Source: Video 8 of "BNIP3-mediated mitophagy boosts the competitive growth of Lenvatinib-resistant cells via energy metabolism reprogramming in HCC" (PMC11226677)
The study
The authors made a lenvatinib-resistant line (Huh7R) by growing the human liver cancer line Huh7 in rising doses of lenvatinib (3–30 µM) for 6 months. They culture Huh7R, parental Huh7 and mCherry-tagged Huh7 (Huh7m) alone or mixed 1:1, and ask whether resistant and sensitive cells affect each other.

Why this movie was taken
It is one of the single-culture controls for the co-culture movies. It shows Huh7R alone; the caption mentions no drug. Huh7R carries no mCherry tag, and the frames are a single greyscale transmitted-light view with no fluorescent marker. High content imaging (Perkin Elmer Operetta), 10X objective, started after cell attachment. The methods give one image every 30 min for 48 h; the file has more frames than that schedule would give, so the time per video frame is uncertain. No clock or scale bar is visible in the two frames checked.

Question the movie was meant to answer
How do Huh7R cells behave over 48 h without other cells, and does their number or coverage change?

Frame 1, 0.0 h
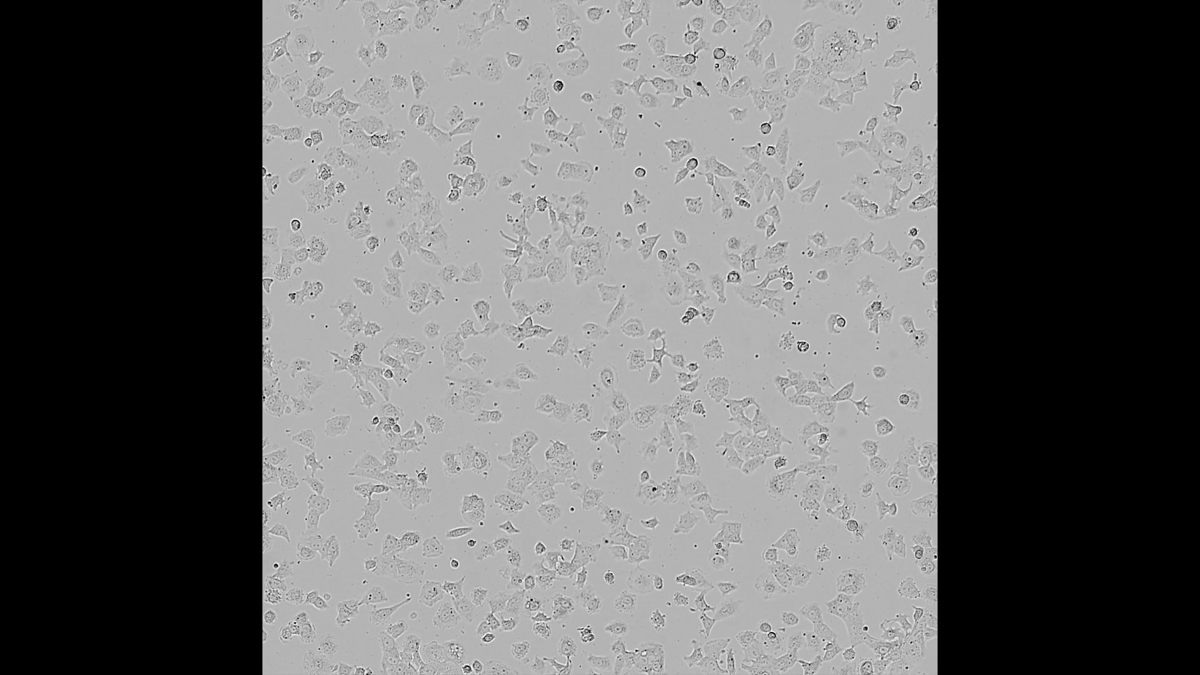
These are Huh7R cells, human liver carcinoma cells selected over six months in rising lenvatinib, a drug that blocks VEGF and FGF receptors and several related kinases (PMC4156793). As adherent epithelial cells, they normally grip the substrate through integrins, spread by pushing out actin-driven lamellipodia, join neighbours through cadherin junctions, and round up briefly to divide. This control asks what they do with only each other for company: growth should fill the open substrate, whereas death or arrest would leave it bare. With no marker, cell state has to be read from shape and refractility.

At the start the population has attached but is far from confluent, with somewhat under half of the substrate covered. Many cells are flat and thin, some polygonal and some drawn out into short processes, so adhesion and spreading are well under way. They sit singly or in small islands whose members touch edge to edge, probably through early junctions, with wide gaps between islands. Cell size varies, and a few are very broad. Scattered round, refractile cells could be in mitosis, not yet spread, or dying; one frame cannot separate these. Some cells have a granular, knobbly outline that may reflect blebbing or stress, or just incomplete spreading. Free space is therefore not yet limiting growth.

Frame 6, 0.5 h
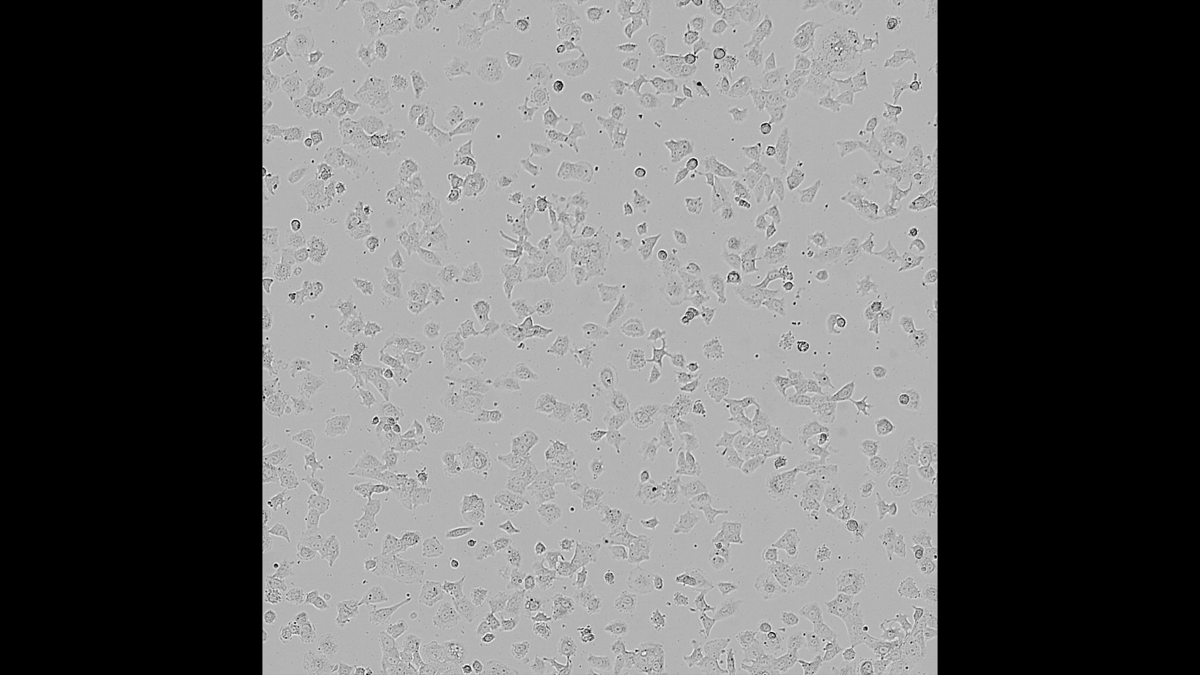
The Huh7R cells show no visible change over this interval: the same flat cells keep the same outlines, the islands keep the same contacts, and every round, refractile cell I can follow is still round and in place. No cell divides, detaches or spreads into the open substrate.

This stillness should not be read as arrest. Living adherent cells usually ruffle their edges and shift their granules within half an hour, and blebs come and go within minutes, yet even the knobbly cell borders look unchanged. The video probably repeats a single exposure here, since it holds more frames than one image every 30 min would give, so little or no biological time may have passed. The round cells therefore remain unresolved: mitotic cells should divide and flatten again, late-attaching cells should spread, and dying cells should shrink, fragment or lift off.

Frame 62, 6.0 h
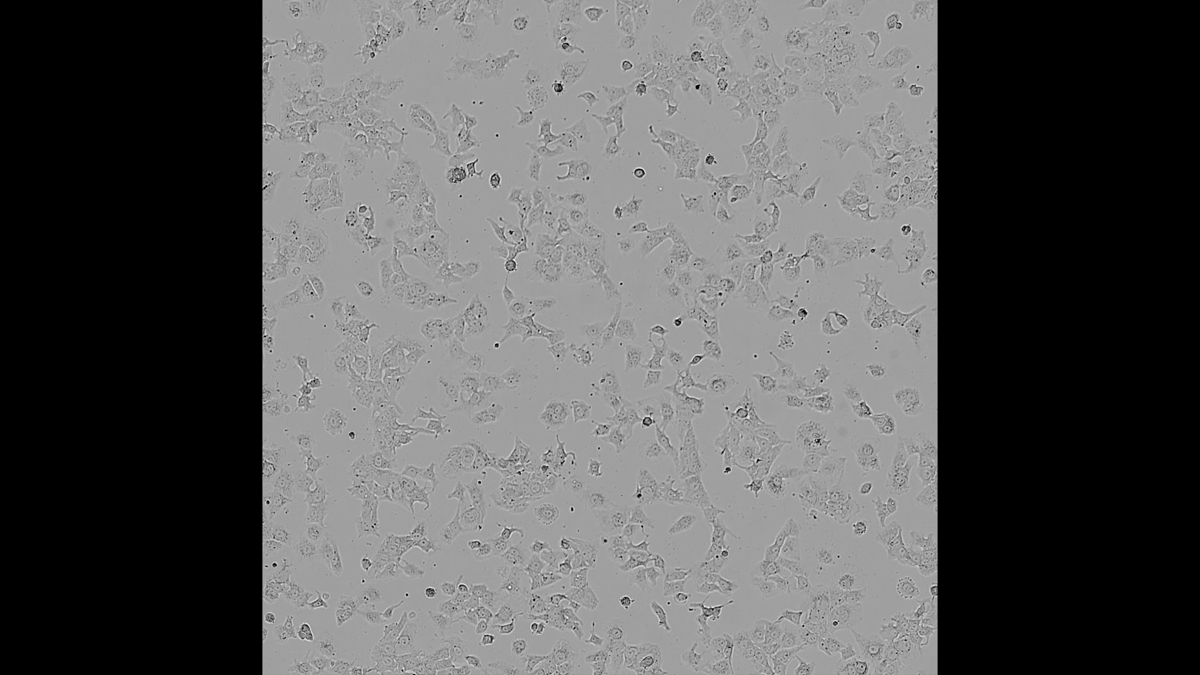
The Huh7R cells are now flattening, crawling and joining up, so small islands merge into larger sheets and strands, although wide bare areas remain. Lamellipodia pulling against integrin adhesions probably drive the spreading, and cadherin contacts probably hold cells together once they meet. Most of the gain in coverage looks like spreading and migration, with some cell division likely.

The round cells now separate into different fates. Many flatten, as expected of late attachers or cells leaving mitosis. Within islands, a few flat cells round up, and a pair of small round cells appears and flattens again within about an hour on the label clock, which fits mitosis. A few do neither: one isolated cell stays round throughout, and another becomes dark and lumpy and stays so for hours, probably dying.

Some knobbly-edged cells stay attached with the same outline, so that shape alone does not signal imminent death. The population is clearly active, supporting a repeated exposure as the cause of the earlier stillness.

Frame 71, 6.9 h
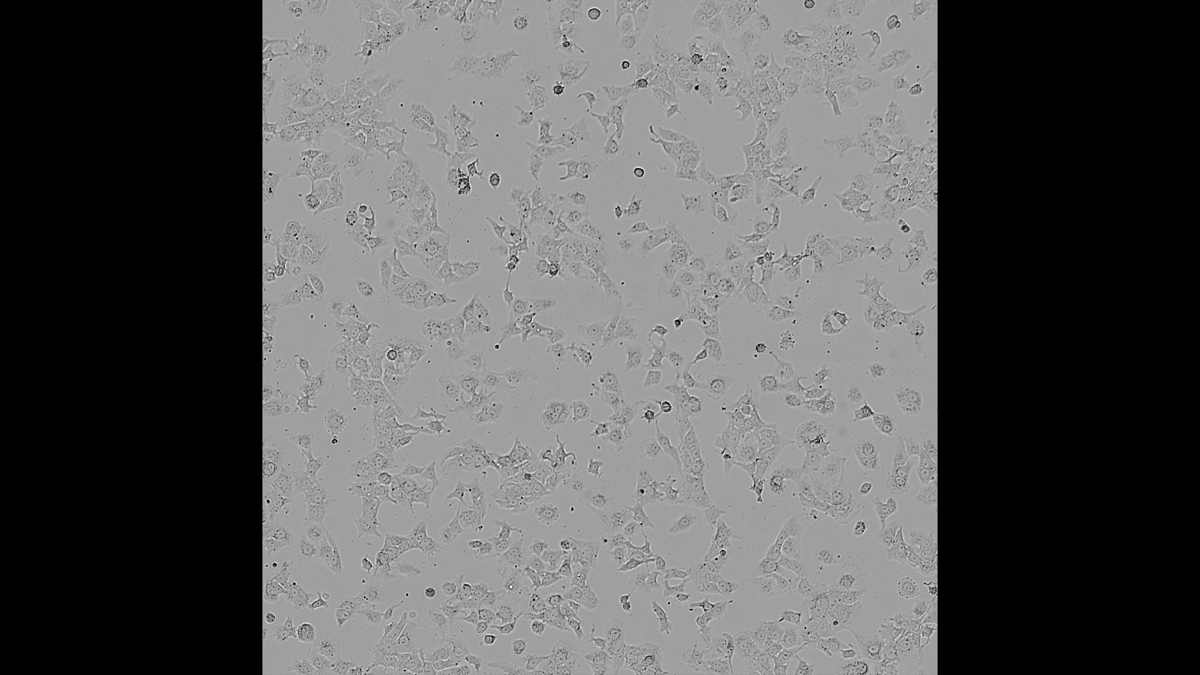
Several Huh7R cells are rounding up, probably entering mitosis, when actomyosin tension and loosened adhesions make a cell spherical. Flat cells within islands become round and refractile while their neighbours stay spread, which argues against general detachment. One attached round cell in a central cluster is replaced by two smaller bodies side by side, probably daughters, and beside another round cell a second appears, either a sister or a neighbour rounding up.

Death is probably under way too: a large, granular round cell beside a spiky neighbour contracts into a dark, lumpy mass, consistent with blebbing and fragmentation, though only a death marker could confirm it. The long-lived isolated round cell still neither spreads nor divides, so it is unlikely to be in normal mitosis. Coverage barely changes.

All these changes arrive in one step between otherwise identical frames, so each exposure is held for several frames; the order of events within that step is lost.

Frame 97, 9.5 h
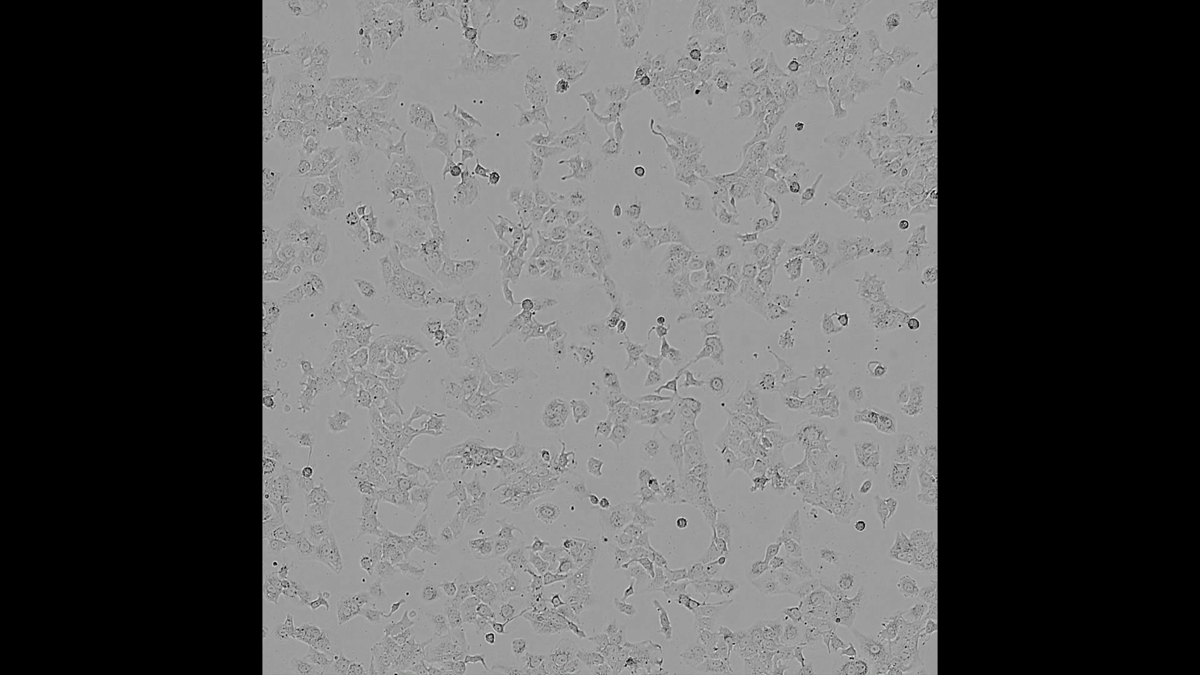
The Huh7R cells are cycling: cells round up, split and flatten again without leaving the substrate. Near the central strand, two rounded cells give way to a compact group of small bodies, then to flat cells stretched between neighbours, probably daughters rebuilding integrin adhesions and pushing out lamellipodia. Later, a contracted cell beside a lower island is replaced by two matching small round cells, a likely division. An isolated flat cell nearby rounds up in place, as expected at mitotic entry. Another cell, tethered to its neighbours, stays round for over an hour by the labels, perhaps in prolonged mitosis or stress.

Flat cells also extend narrow bridges between islands, but retraction elsewhere offsets this, so coverage barely changes.

The dark, lumpy mass I called probably dying seems to have reopened into a paler, granular attached cell, so that call now looks doubtful; transient blebbing is likelier. The long-lived isolated round cell remains unspread and undivided.

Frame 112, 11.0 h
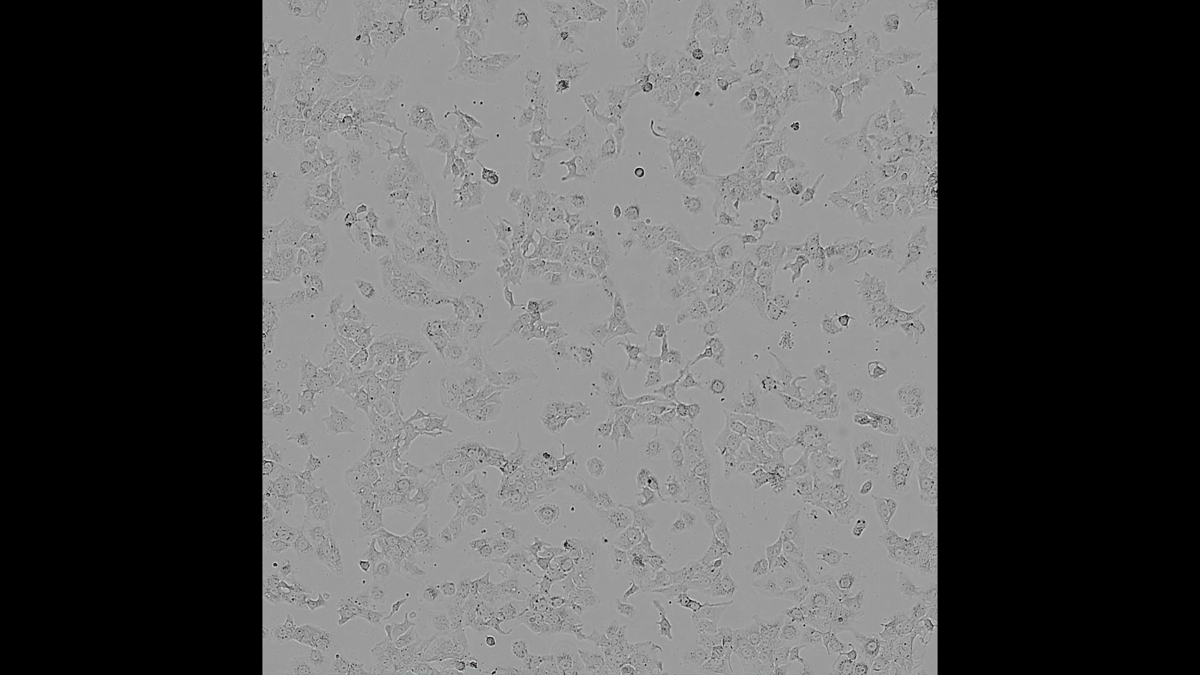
Several Huh7R cells complete division here, and the daughters respread quickly. At the tip of an island, one round cell becomes two smaller round cells and then flat cells within about an hour on the label clock. The isolated cell that had rounded up also splits into a pair that is flattening, which supports the earlier reading of mitotic entry. Once daughters separate, mitotic tension probably relaxes and integrin adhesions rebuild. Another isolated round cell becomes a compact doublet, probably daughters not yet spread. Fewer round cells remain, suggesting exits from mitosis outpaced entries.

Not every round cell divides. One in open space turns mottled and then disappears without leaving a flat cell, so it probably detached, although drifting away alive is possible. The long-lived isolated round cell persists.

Flat cells also extend and join islands into a more continuous strand, adding cohesion but little coverage. New exposures arrive about every half hour, matching the stated imaging interval.

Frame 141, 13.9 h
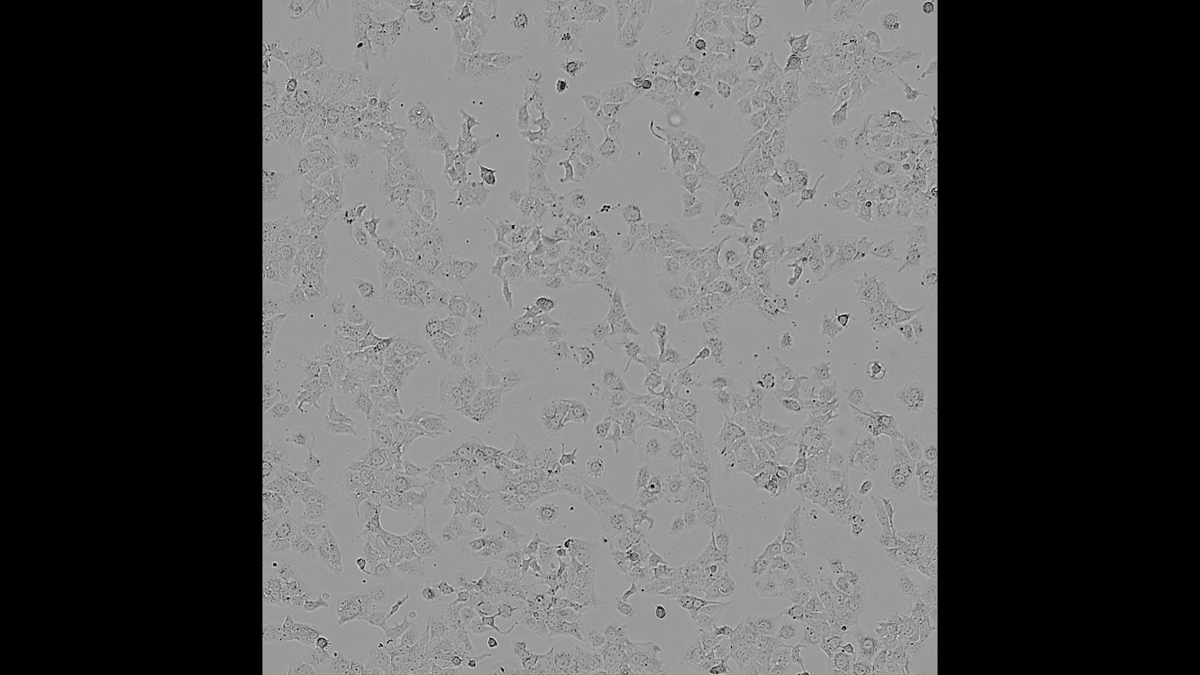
Huh7R cells are gaining cells by division and losing a few by death or detachment. The clearest division starts in a lone flat cell beside the central upper island. It rounds up, becomes two small bodies and then flattened daughters within about an hour and a half, and the daughters end up close to the island. Another isolated round cell elongates into a doublet and respreads, and below, a spindle-shaped cell has just rounded up, probably entering mitosis.

Nearby, a small round cell condenses into a dark clump that throws out a string of fragments and never respreads. This fits apoptosis, with caspases dismantling the cytoskeleton, though no death marker confirms it. Its attached neighbour stays intact, so the loss looks local. The long-lived isolated round cell disappears without leaving a flat cell, so it probably detached, having never visibly spread or divided.

Neighbouring cells keep spreading and closing gaps within islands, so coverage rises slightly, but large bare areas remain.

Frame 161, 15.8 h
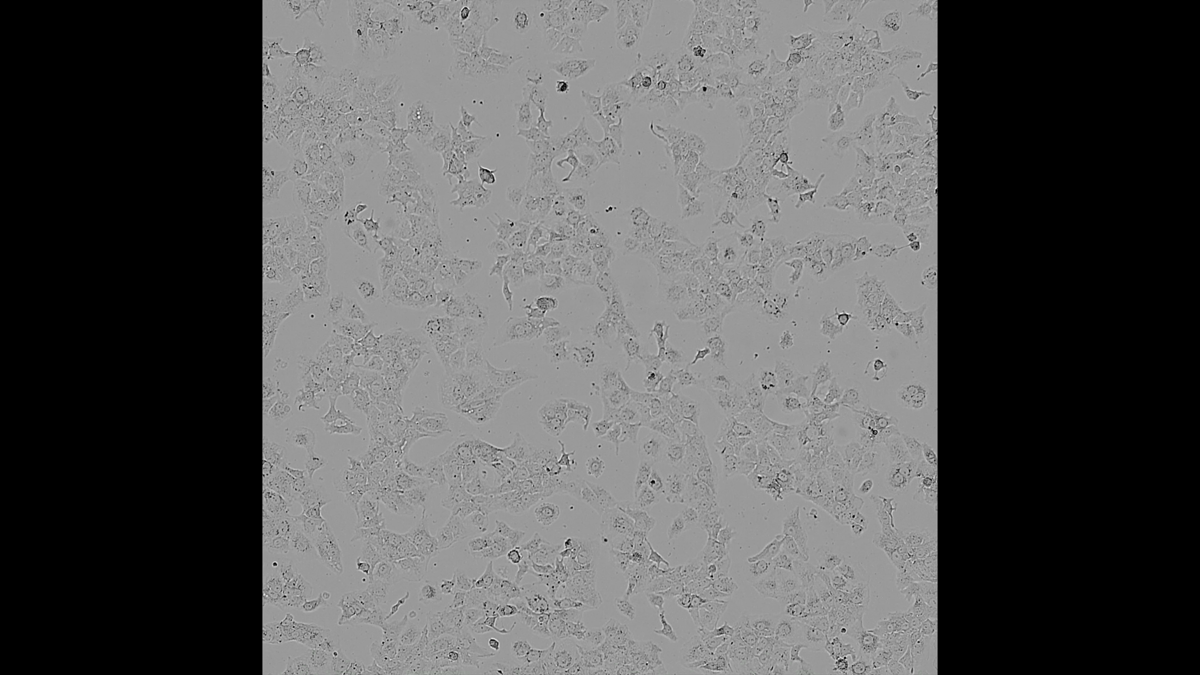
Huh7R cells keep cycling, and several cells pass from rounding to respreading within about an hour on the label clock. At the left end of the upper-right cell band, a flat cell rounds, becomes a lumpy cluster, then flattens. A cell in the strand just above follows the same course. Both were probably dividing and blebbing: at mitotic exit, strong cortical contractility can push membrane out before adhesions rebuild. A lumpy outline alone is therefore weak evidence of death. The spindle-shaped cell that had rounded up also splits and flattens again, supporting mitotic entry. At the band's right end, another cell stays round for at least half an hour, tethered by a thin process, then becomes a doublet.

Nearby, an isolated round cell with a broad, clear margin contracts into a small, dark, angular body, perhaps from stress or early death. The fragments of the probable apoptotic cell dwindle. Coverage barely rises, since new daughters mostly reoccupy existing islands.

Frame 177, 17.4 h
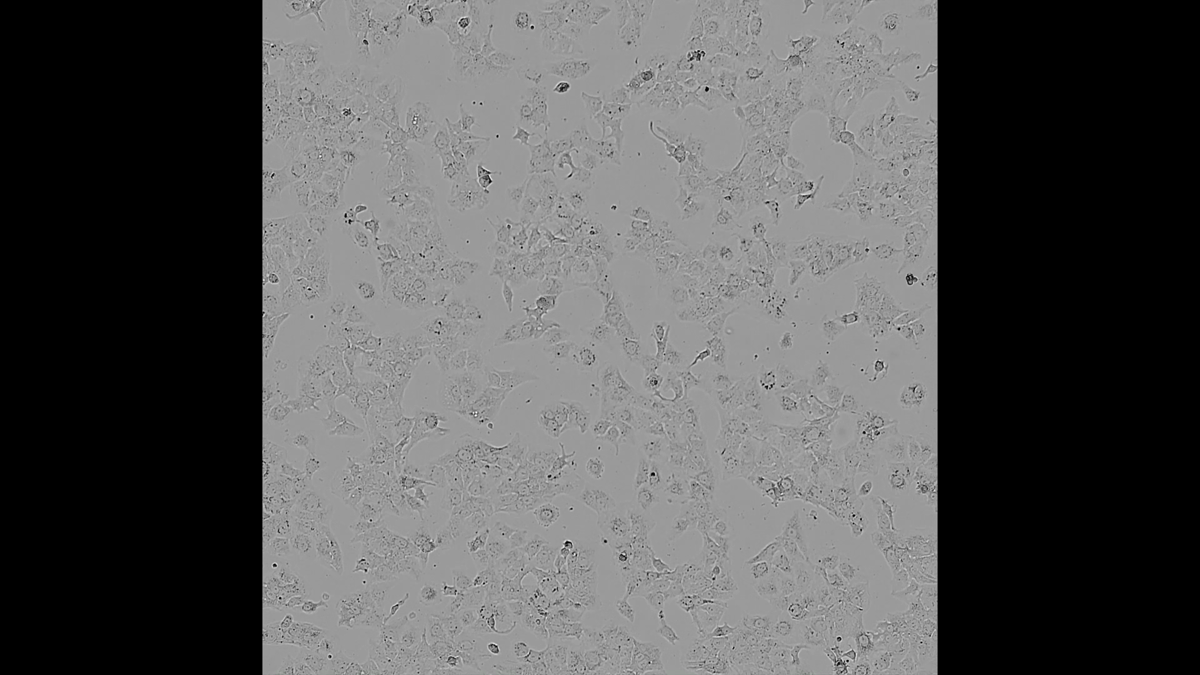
Huh7R cells are now remodelling sheet edges and joining islands while divisions continue, so cohesion changes more than coverage. The tethered doublet at the right end of the upper-right band flattens by the next exposure, and its probable daughters help link the band to the sheet above, supporting the earlier division reading. A round, refractile cell in the upper-right strand also respreads. In the lower-left sheet, a cell rounds up, then gives way to flat, spiky cells within about an hour on the label clock, a likely but unresolved division.

Higher up, a cell at the tip of one sheet moves into a gap and extends a process until it bridges to the next sheet. Actin protrusion and myosin traction probably drive this, with cadherins holding the new contact.

The small, dark, angular cells below the band stay attached without fragmenting, so early death looks less certain there. A dark, lumpy clump appears abruptly in open space near the band; it may be a dying cell that drifted in.

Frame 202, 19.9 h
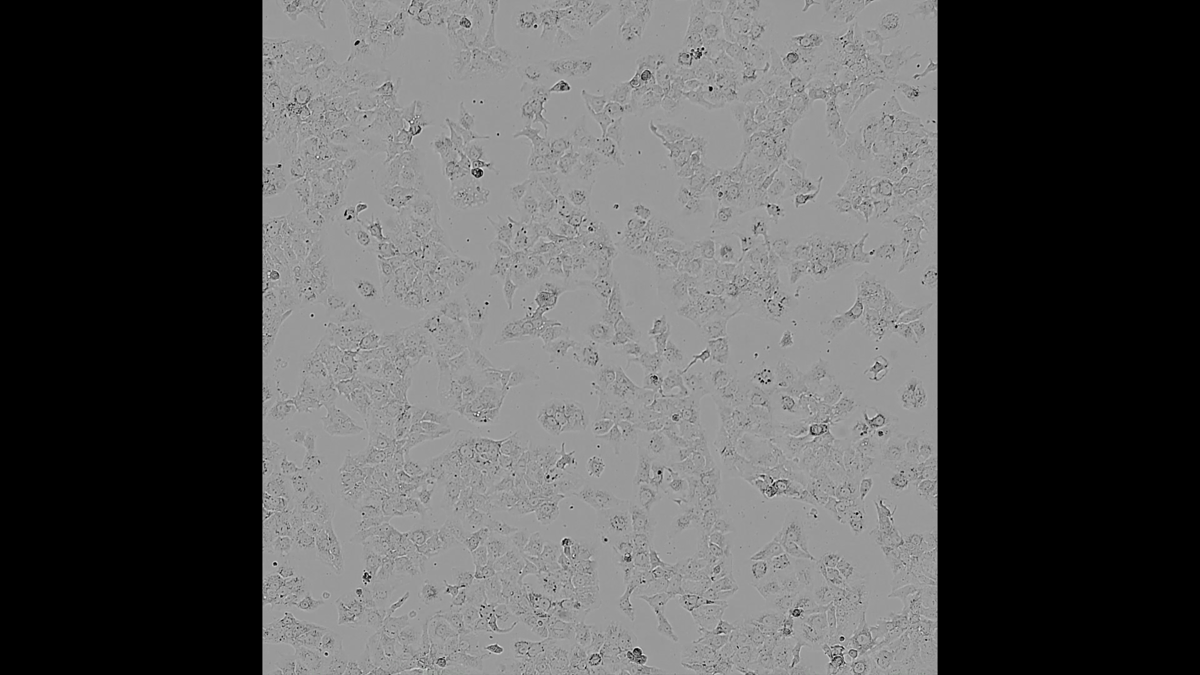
The Huh7R cells keep cycling and respreading, and two suspected deaths now look like recoveries. Below the upper-right band, the small, dark, angular cells I suspected of dying are now flatter and paler with wider, spiky margins. Integrin adhesion and actin protrusion have probably resumed, so their contraction was reversible. By contrast, the dark clump in open space nearby disappears within about an hour, consistent with a loosely attached, perhaps dying cell washing away.

Near the lower edge, a spindle-shaped cell rounds up and then becomes a compact cluster, probably dividing. Below an upper-left island, a contracted cell becomes a dark ball and stays round for over an hour without splitting; delayed mitosis and early death both remain possible. At the same island's tip, a cell rounds while tethered to the neighbouring sheet, then is replaced by a dark body at that sheet's edge, probably the same cell pulled across by contraction of the tether. Coverage changes little, and wide gaps persist.

